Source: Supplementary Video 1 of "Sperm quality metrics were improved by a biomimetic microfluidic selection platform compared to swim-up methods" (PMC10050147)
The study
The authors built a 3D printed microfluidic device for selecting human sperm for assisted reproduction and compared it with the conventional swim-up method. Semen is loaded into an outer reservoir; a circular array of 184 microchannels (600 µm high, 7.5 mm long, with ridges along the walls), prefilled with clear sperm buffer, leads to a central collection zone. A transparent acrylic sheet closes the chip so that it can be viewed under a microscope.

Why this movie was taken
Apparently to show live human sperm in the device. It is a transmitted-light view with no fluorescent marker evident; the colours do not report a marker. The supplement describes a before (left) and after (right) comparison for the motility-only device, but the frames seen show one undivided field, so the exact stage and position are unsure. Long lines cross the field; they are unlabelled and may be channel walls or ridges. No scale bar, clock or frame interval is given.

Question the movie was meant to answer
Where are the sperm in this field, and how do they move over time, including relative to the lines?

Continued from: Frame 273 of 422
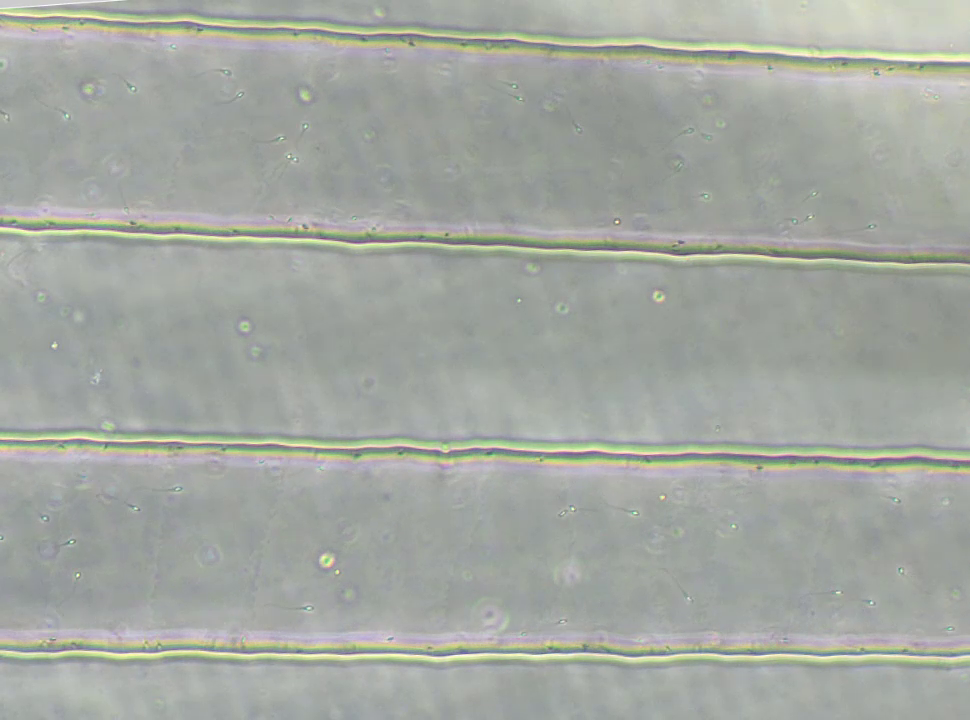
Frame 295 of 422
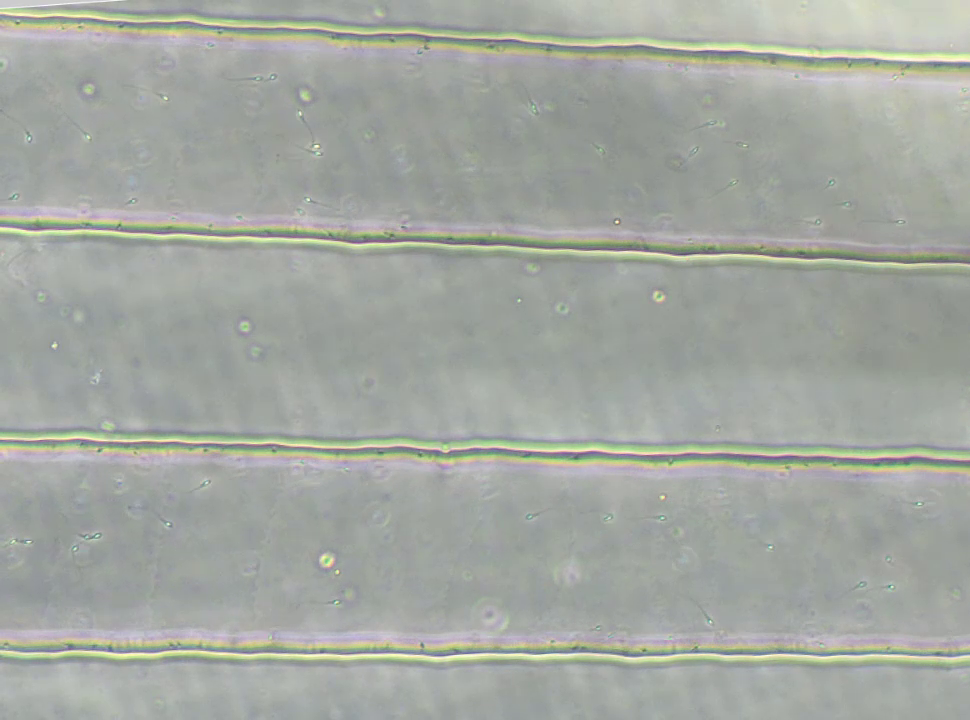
The sperm keep swimming independently, and crossings in both channels show little common drift. In mid lower channel, two cells whose heads nearly touched part in opposite directions. One travels forward and the other backward, each covering about the same distance, and the backward swimmer ends head first with its tail trailing. That again leaves room for only a very weak current. In the upper channel, two sperm that had been running backward along the lower wall, against the oncoming heads, now move off it while still pointing backward. Wall-following can therefore be long, end without reversal, and go in either direction.

Near the start of the lower channel, the steep climber still gains almost no length. A descending cell catches the sperm ahead of it, and their heads end almost together just beyond the climber. They come from different headings, so this is probably a chance meeting rather than adhesion or cooperative swimming.

Below the upper wall, the leader now climbs while its follower descends, confirming their split. The sperm that left the lower wall keeps a steady forward pace and drifts slightly farther inward.

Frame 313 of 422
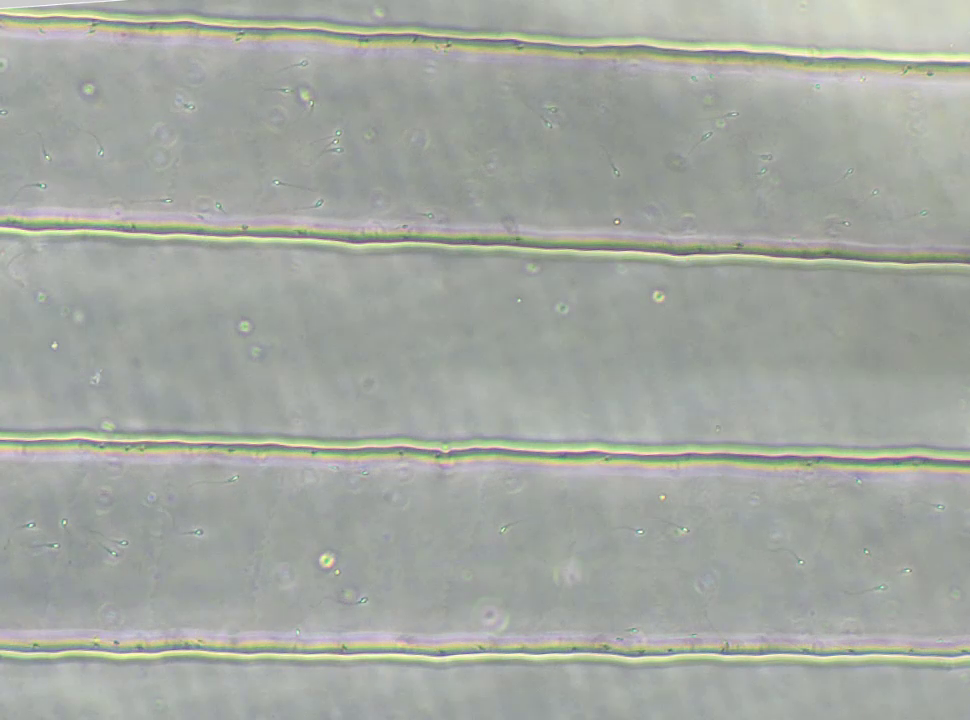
Self-propulsion now outweighs flow in both channels. In the lower channel, the backward swimmer keeps going head first and sinks slightly. In the upper channel, another backward swimmer moves obliquely inward from near the lower wall, its tail trailing. Each covers about as much ground as nearby forward swimmers, so any current here must be close to negligible.

Near the start of the lower channel, the steep climber keeps rising and even slips a little backward. The two cells that met beside it travel on together at the same pace, with heads close and tails roughly parallel. That outlasts a brief crossing, so my chance-meeting reading is less secure: similar headings or fluid coupling between their tails could keep them alongside, though nothing shows adhesion. Just behind them, another close pair splits, one climbing and the other continuing lengthwise.

Below the upper wall, the leader keeps climbing but its follower levels out, so headings remain adjustable. Farther along, a descending sperm reaches the lower wall's edge zone.

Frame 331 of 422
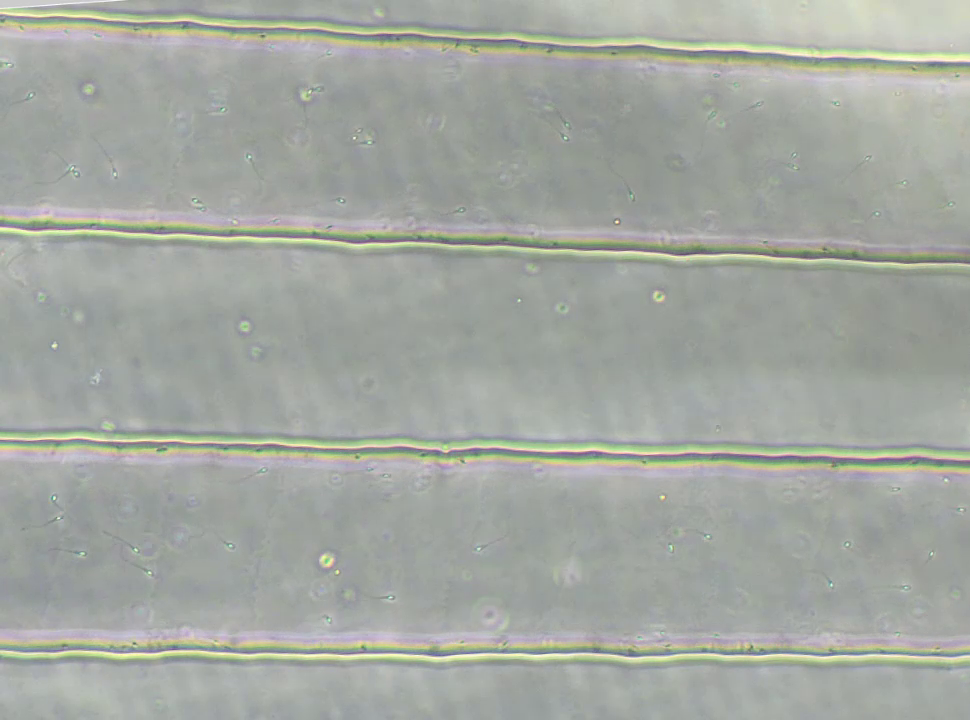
Paired sperm in the lower channel turn out to be independent swimmers. The two that had stayed close near its start now part: the lower one keeps advancing and slants toward the lower wall, while its partner gains much less length until their heads clearly separate. That removes the support for lasting adhesion or coupling and favours a temporary overlap of similar headings. In the upper channel, one descending and one climbing sperm converge until their heads almost touch, tails still pointing along their different approach paths, so such meetings can arise simply because courses cross.

Walls exchange cells in both directions: one sperm rises inward from the lower edge zone of the lower channel, while the leader below the opposite wall climbs into that wall's edge zone.

Both backward swimmers continue head first at a pace similar to forward neighbours, and the steep climber again slips slightly backward, which keeps any current close to negligible.

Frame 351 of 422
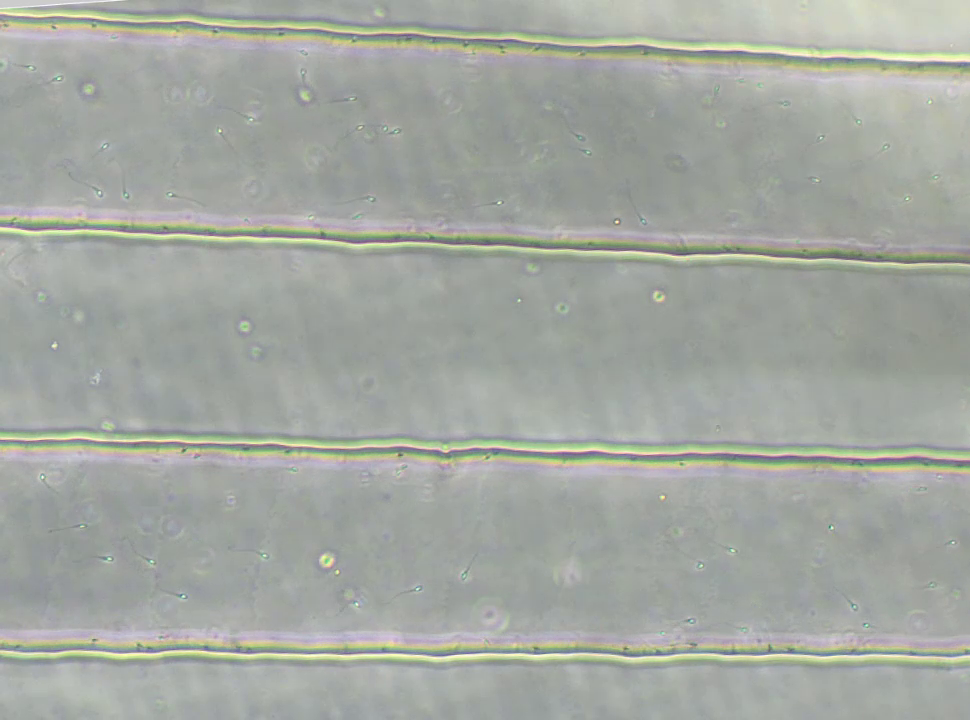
Crossing sperm hold their own headings, so close meetings break up without deflecting them much. In the upper channel, the climbing and descending cells whose heads nearly touched have passed each other: the climber moves forward and inward, while the other sinks to the lower wall beside another descender. This confirms that their meeting was a crossing of courses.

Near that wall, two adjacent heads also part. One moves forward into the edge zone, while the other travels backward almost parallel to the wall, tail trailing, and speeds up toward the end. Two forward swimmers also run nearly lengthwise just inside the wall but drift slightly inward. The wall can therefore probably guide cells loosely in either direction, without setting which way they go.

In the lower channel, the backward swimmer veers steeply toward the lower wall, its tail swinging behind its new heading. An asymmetric flagellar beat could produce this turn, though rolling or movement in depth could contribute. The steep climber keeps rising and slipping backward, still arguing against appreciable flow.

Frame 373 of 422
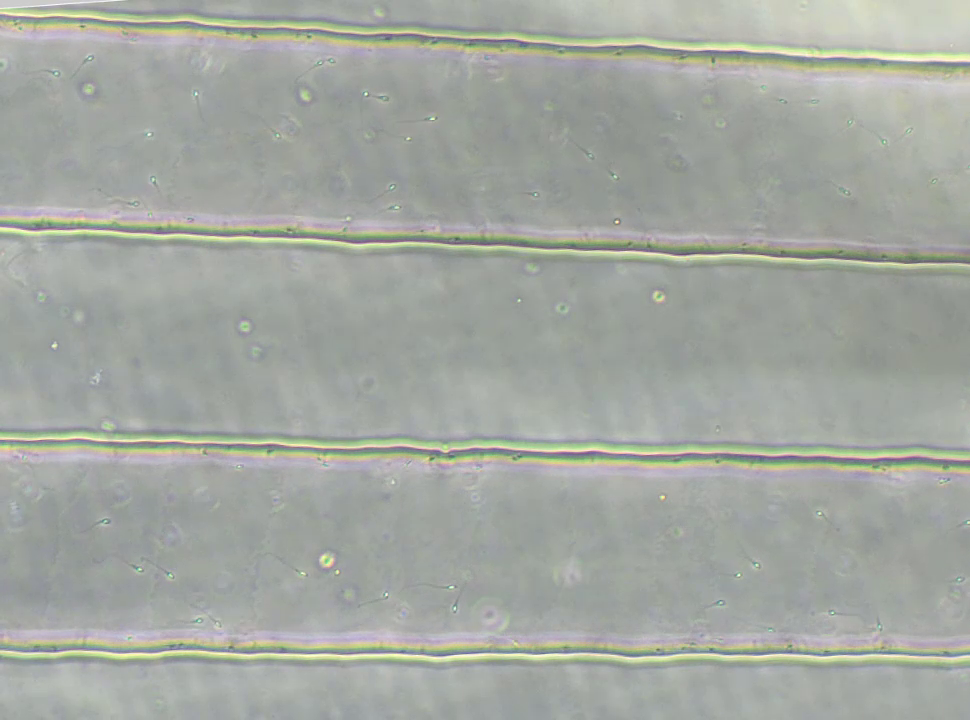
The sperm keep separate courses, and a turn in swimming direction can outlast the yaw of individual beats. In the lower channel, the former backward swimmer keeps descending after its veer, crosses just ahead of a forward swimmer and gains little length. That sustained course favours a real change of heading, probably from asymmetric flagellar bending, over a brief wobble.

While most edge cells keep filing along the walls, those just inside them come and go. The backward cell beside the lower wall of the upper channel turns steeply inward, its tail trailing toward that wall. In the lower channel, one sperm edges out of the lower edge zone while another descends beside it, their heads ending close together. The steep climber completes its crossing and enters the edge zone of the upper wall, still slipping slightly backward.

Several cells travel backward at once, including one climbing steeply through the upper channel after leaving its lower wall and two farther along the lower channel. They remain a small minority, and most others still advance.

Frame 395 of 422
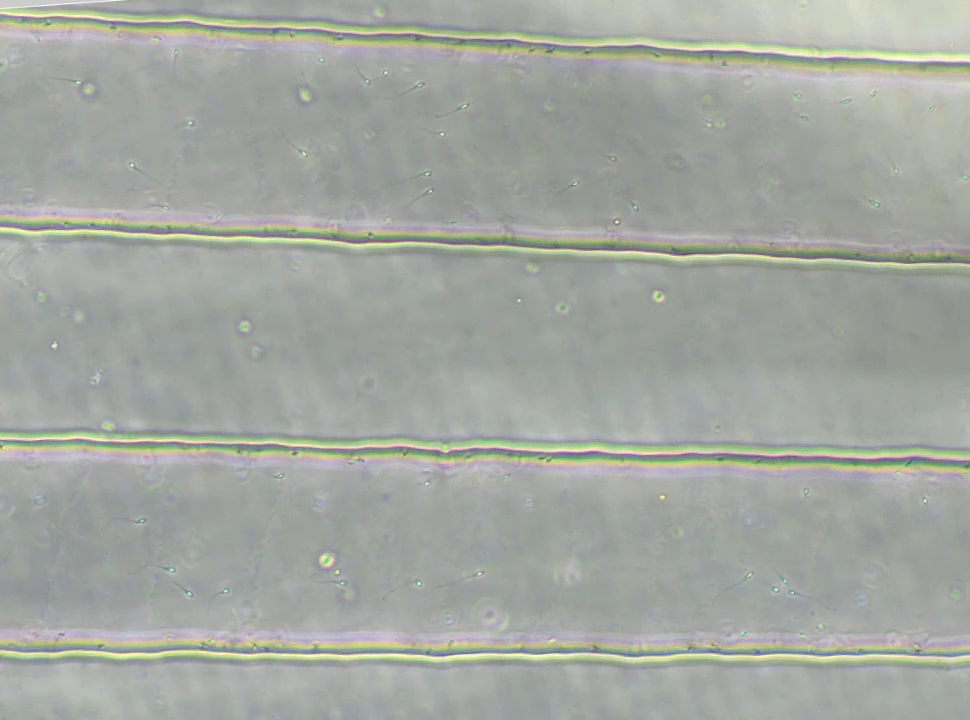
The sperm keep swimming under their own power, and the former backward swimmer in the lower channel completes its turn into the lower wall. It descends head first, slipping slightly backward, then disappears in the edge zone, so its new heading lasted well beyond single beats. The forward swimmer whose path it crossed climbs gently away. At the opposite wall, the steep climber that has just arrived runs backward along the edge toward the start of the channel, keeping the slight backward heading it brought.

Near the lower wall, the two heads that had met there separate: one rises inward, while the other probably enters the edge zone. Below the upper wall, two sperm advance nearly parallel to it, as surface guidance would predict, though I cannot exclude a chance alignment.

In the upper channel, the backward cell that had turned steeply inward now takes a shallower course, so that steepness was partly temporary. The steep climber there nears the upper wall. Farther along the lower channel, a backward swimmer comes close to two probable forward swimmers, again showing opposite headings in the same fluid, with little sign of flow.

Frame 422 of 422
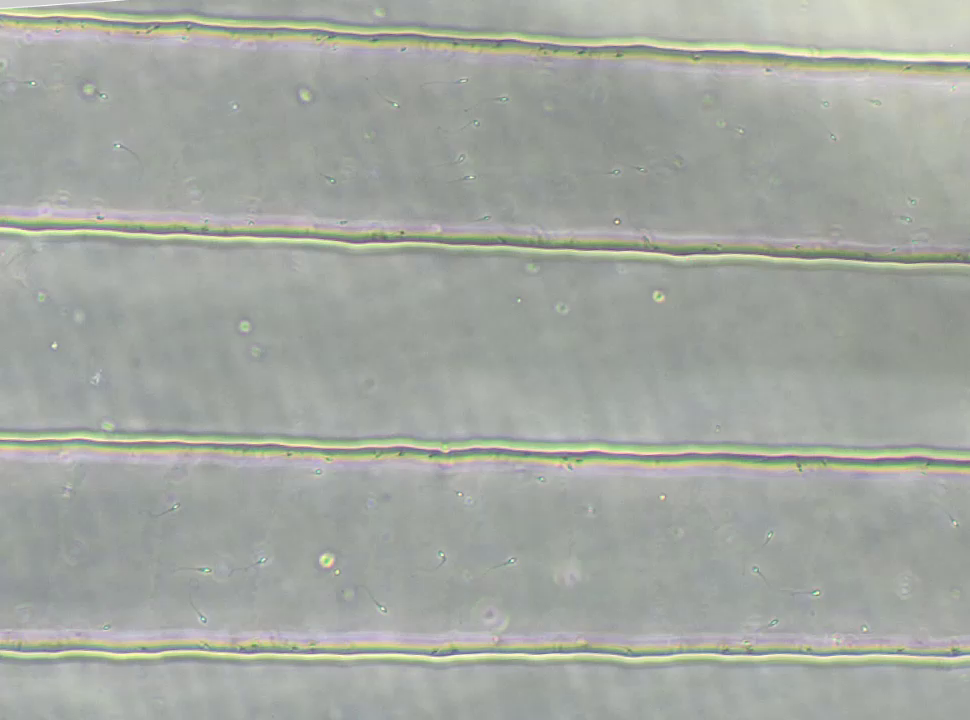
The sperm end the movie still propelling and steering themselves, and six neighbours in the lower channel now fan out. One runs lengthwise, three climb and two descend. One descender steepens toward the lower wall and gains far less length, while a climber bends upward; asymmetric flagellar beating is a likely cause. Farther along, the backward swimmer and a forward one have apparently passed and separated, each covering similar ground, so flow still looks close to negligible.

Of the two sperm running just inside the upper wall, one edges toward it and the other drifts inward, so those two were held loosely at most. In the upper channel, the steep climber disappears at the upper wall and a descender at the lower, while the backward cell climbs steeply again; its shallower course was temporary.

Overall, sperm occupy both channels and mostly head one way. More than half of the heads I can follow lie in the narrow edge zones, where many run along the wall for several sperm lengths and some for more than ten, while a smaller number enter or leave. The cell-poor middle band remains consistent with solid wall. The movie cannot show whether they reach the collection zone.

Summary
Human sperm propel themselves along two probable microchannels. Dynein-driven bending of each flagellum pushes the head forward, and because viscosity stops coasting, progress depends on continued beating. Sperm occupy both channels at frame 1, separated by a cell-poor band that is probably solid wall. Dark heads at the four channel edges are not stuck: from frame 42 to the end nearly all of them file along their walls in one common direction, many for several sperm lengths. Over frames 42–48 tails swing and heads yaw while cells gain ground; the focal plane also shifts, so fading tails there are not a change in beating. A few sperm swim the other way, along walls from the start, then clearly through open fluid at frames 100, 172 and 295–313. In open fluid, forward and backward swimmers have nearly equal paces over the whole movie, so any current is at most about a tenth of swimming speed. Some cells enter or leave the walls (frames 100, 145, 225, 273), and one backward swimmer meets the upper wall and turns to run along it (frame 225). Close pairs mostly prove to be crossing courses (frames 331–351). One sperm makes a sustained turn into the lower wall over frames 351–395. At frame 422 neighbours fan out on separate headings.

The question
The movie answers this well for position and direction, less well for speed. Sperm lie in two of the bands between the lines, and more than half of the heads that can be followed sit in the narrow zones beside the lines; the middle band holds only unmoving round bodies (frames 1, 225, 422). Most sperm move lengthwise at steady paces in one direction, advancing about one sperm length in some 30 frames. About 6% of tracked time in open fluid, and less at the walls, is spent going the opposite way (frames 100, 172, 313, 373). Relative to the lines, the commonest behaviour is to run along them; others reach or leave them, with no clear crossing (frames 42, 145, 225, 395). The line identity is inferred, and real speeds, depth paths, the before/after stage, the collection-zone direction and any selection success cannot be read.

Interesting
1. The walls carry much of the traffic. Many edge cells run for several sperm lengths at nearly the open-fluid pace, while those just inside the walls often drift away (frames 42, 225, 273, 422). I am sure of the wall runs, unsure whether side walls or corners hold the cells, because the view looks down through the channel's depth. In other work corners are strongly preferred (PMC4876399), and boundary-following is linked to lower DNA fragmentation (PMC7299960), so it could matter for selection. Imaging the channel end-on, with smooth and ridged walls compared, would test it.

2. Backward swimmers persist among oncoming cells. One could be followed from the lower wall, across the channel, then along the upper wall (frames 100, 172, 225), and two ran backward along a wall before leaving it (frame 295). Cells arriving at a wall seem to keep the lengthwise direction they brought. I am sure the backward swimmers exist; their number fluctuates with no steady rise. Whether they entered from the far end or turned round out of view is unknown. Tracking along the whole channel would tell, and would show whether they reduce net delivery.

3. One sperm turned and held its new course to the wall (frames 351–395). An asymmetric beat could explain it; in tethered human sperm, a second harmonic of the beat turns the cell, and progesterone, which evokes calcium entry, strengthens it (PMC5680276). Rolling or depth movement could too. I am fairly confident of the turn, not the mechanism. High-speed three-dimensional flagellar imaging with a calcium indicator would test it.

